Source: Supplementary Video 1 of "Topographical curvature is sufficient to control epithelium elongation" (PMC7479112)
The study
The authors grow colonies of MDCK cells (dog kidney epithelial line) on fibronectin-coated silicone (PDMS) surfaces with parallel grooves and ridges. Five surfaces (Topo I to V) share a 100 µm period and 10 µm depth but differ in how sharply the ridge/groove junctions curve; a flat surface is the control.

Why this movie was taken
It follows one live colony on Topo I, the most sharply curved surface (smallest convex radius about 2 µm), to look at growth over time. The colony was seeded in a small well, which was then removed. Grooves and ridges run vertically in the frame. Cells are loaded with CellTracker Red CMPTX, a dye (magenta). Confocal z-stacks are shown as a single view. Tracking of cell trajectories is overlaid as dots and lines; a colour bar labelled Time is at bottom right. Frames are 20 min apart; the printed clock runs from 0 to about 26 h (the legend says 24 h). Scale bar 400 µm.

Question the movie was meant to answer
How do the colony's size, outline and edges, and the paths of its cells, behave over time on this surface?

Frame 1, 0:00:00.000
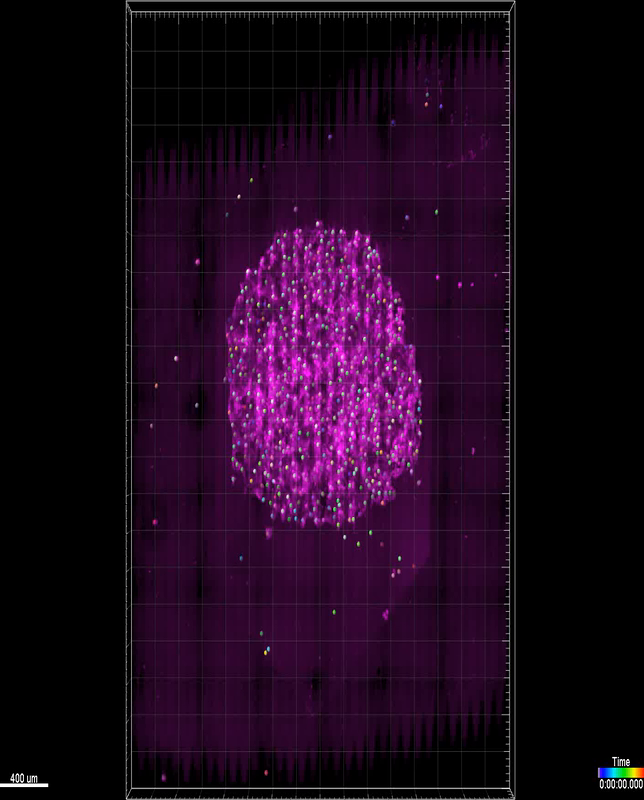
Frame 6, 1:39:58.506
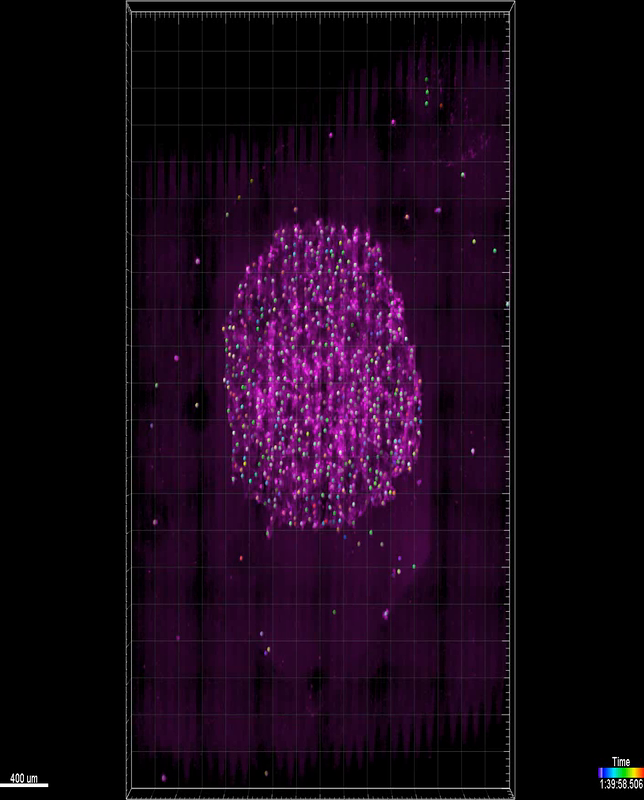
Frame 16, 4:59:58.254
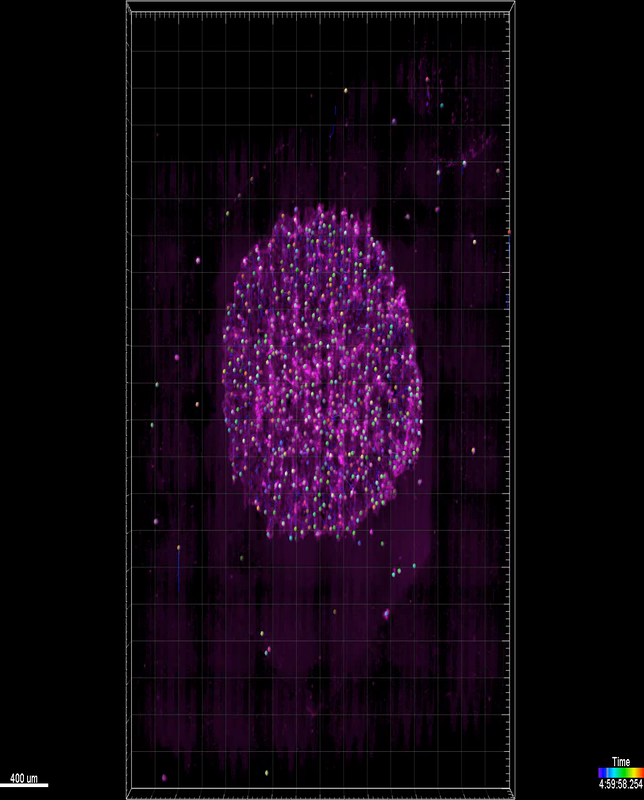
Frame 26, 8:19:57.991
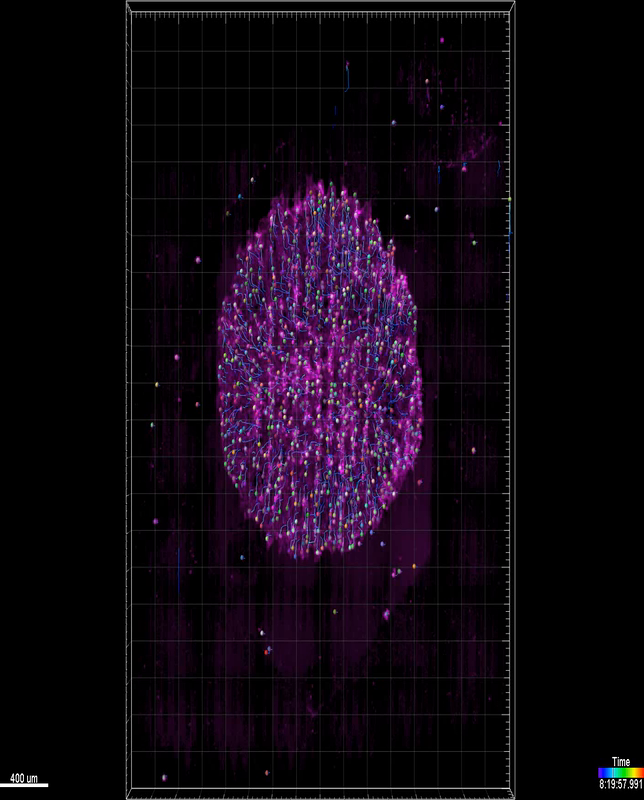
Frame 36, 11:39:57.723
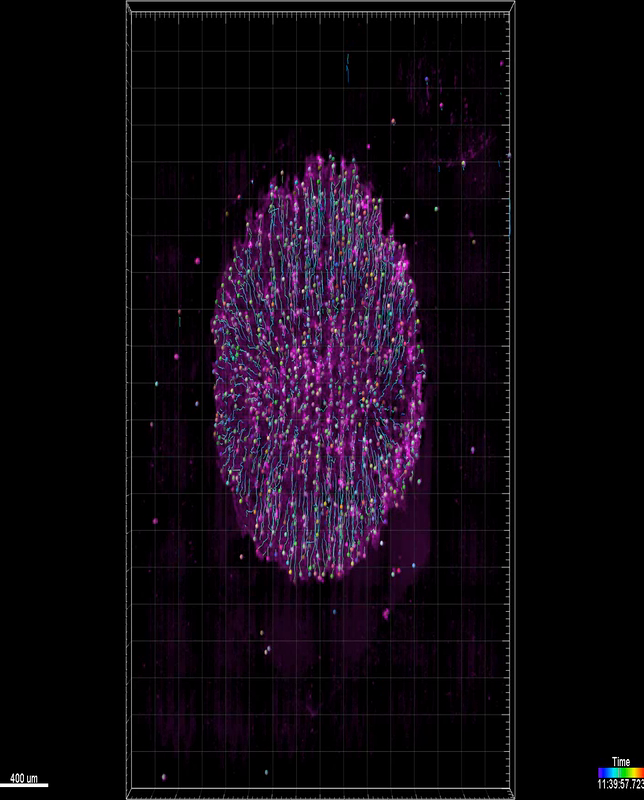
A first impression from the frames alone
The colony becomes a tapered lens rather than a stadium: central lanes gain more length than lateral lanes. Seen: the sheet starts nearly round and ends as a lens with tapered ends. By a rough by-eye reading, a lane just inside the slower-tapering flank gains clearly less absolute length than a central lane, although both roughly double. Inference: if every lane front crawled at the same speed regardless of what lay behind it, each lane would gain the same length and the colony would become a stadium. A gain that scales with the lane's initial length is closer to growth spread along each lane (division or stretch throughout, each groove acting as a nearly one-dimensional colony). Central leaders being faster, or flank cells feeding inward, could give the same shape. The background does not predict which applies.

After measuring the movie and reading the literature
Colony tapers; along-groove advance nearly even across lanes
One round sheet of kidney cells on grooves grows into a pointed lens, as the paper already plots; in fixed grooves the central lanes gain only about a quarter more length than the outer ones, far less than their starting lengths would predict, although a uniform stretch of the whole sheet fits the outline too.

Two things limit any conclusion: this is one colony, and neither division-blocked nor rectangular colonies exist here. The cause of the shape is therefore untested.

The first reader saw a round MDCK colony on grooves become a tapered lens and proposed that each lane gains length in proportion to its start, as if every groove were a separate one-dimensional colony.

The shape is real. The view is stretched 1.56-fold along the grooves; corrected, the colony starts round, as in the paper. At three of three thresholds central lanes gain about 1715 um and flank lanes about 1400 um in 26 h, and both tips sharpen. Not all lanes roughly double: central ones reach 2.0-2.1-fold, the outermost up to 2.9-fold.

Proportional gain is not what fixed grooves show. The log-log exponent is 0.22-0.39, and equal gain fits better in 8 of 9 threshold-by-window tests. Lanes 300 um from the centre, only about 3% shorter at the start, gain 12-14% less. So independent grooves are unlikely, about 8%. Against this, within 500 um of the centre proportional gain fits slightly better.

The other half of the reader's idea survives. From 4 h, outward velocity rises almost linearly from midline to tip, so stretch is spread through the sheet. If lanes are rescaled for the colony's widening, proportional gain wins 9 of 9. That describes one coupled sheet stretching, which I cannot exclude (about 35%).

I slightly prefer fronts crawling along the grooves at similar speed in every lane (about 45%). Motion starts at the ends: in the first 4 h cells there move at 15 um/h while the middle is almost still. Over 8-24 h the along-groove advance is about 36 um/h and hardly varies with edge tilt or current lane length in 312 of 360 segments. This overturned my own earlier guess that tilted shoulders slow. In the first 8 h, though, advance correlates weakly with lane length, and a constant-front outline fits worse than an affine one. Neither explains the sharp central point, where leader lanes may add.

The paper already overlays this movie's pointed outlines (Fig 2a) and maps fast tips and a narrowing fast arc (Fig 2c,d). Size-independent MDCK edge speed without grooves is known (PMC7498264). What remains is a lane plot and the hint that slower shoulders are partly projection. The other two movies show actin only.

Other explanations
1. Whole-sheet, near-affine stretch with cells coupled across grooves: about 35%. For: widened-frame proportional fit 9 of 9; affine is the better of the outline models; distributed stretch; my estimate is that an ellipse stretched this way also gives only a weak fixed-lane dependence. Against: edge-first onset; outermost stretch is lower late (16-20 h: 0.015 and 0.022/h against 0.032-0.035/h); the centre stands about 200 um above affine.

2. Each groove an independent 1-D colony, gain proportional to its L0: about 8%. For: inner-lane RMSE favours proportional; stretch is distributed. Against: 8 of 9 fixed-groove fits favour equal gain; lanes of nearly equal length differ in gain.

3. Faster leaders in a few central lanes: about 12% as sole cause; a likely contributor to the point. For: central excess of about 200 um over affine; weak decline of advance with |x|. Against: middle and flank lanes also differ.

4. Flank cells feeding inward: disfavoured; mean transverse gradient in the middle band is outward in 6 of 6 time windows.

5. Artefact of segmentation or display stretch: excluded for the centre-flank difference (3 of 3 thresholds, stretch corrected), not for the lower-right flank.

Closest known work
Nearest: PMC7479112 (source, opened): same colony, outlines and tip-fast edge map. Left over: only the lane-by-lane numbers and the tilt test.

PMC7498264 (opened in passages): MDCK circles and ellipses expand at about 30 um/h whatever their initial size and density; a velocity wave moves inward; edges are slower where the radius is below about 0.75 mm. Same: size-independent front, inward onset. Differs: no grooves, and strongly curved ends slow.

PMC3504005 (opened in passages): corneal epithelial sheets on patterned silk elongate; movement along the features is over 2-fold faster than across; the parallel rate drops with mitomycin. Differs: no lane-length analysis.

PMC4831833 (opened in passages): edge speed depends on starting geometry, slower at sharp convex vertices. Differs: stencil shapes, no grooves.

PMC7174381 and PMC5990758 (abstract openings only): leads on migration-set front speed and on migration without proliferation.

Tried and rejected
Pixel-space geometry (display stretched 1.56x along grooves). My own draft claim that tilted shoulders slow: tested and withdrawn. A strict 0-8 h independence from lane length: softened, since it depends on smoothing. Multiple regression of advance on tilt, |x|, length and time: strongly collinear, signs not interpreted. First-pass lane windows jumped where the mask took in haze. One-frame spot velocities were quantised near 16 um/h, so 2 h displacements were used. Linking check: 78% true, 27% shifted null. Spot density not used to count divisions. Outline models: affine 134, ellipse-front 177, diamond-front 158 um RMSE; none makes the tip. A check failed on a syntax error.

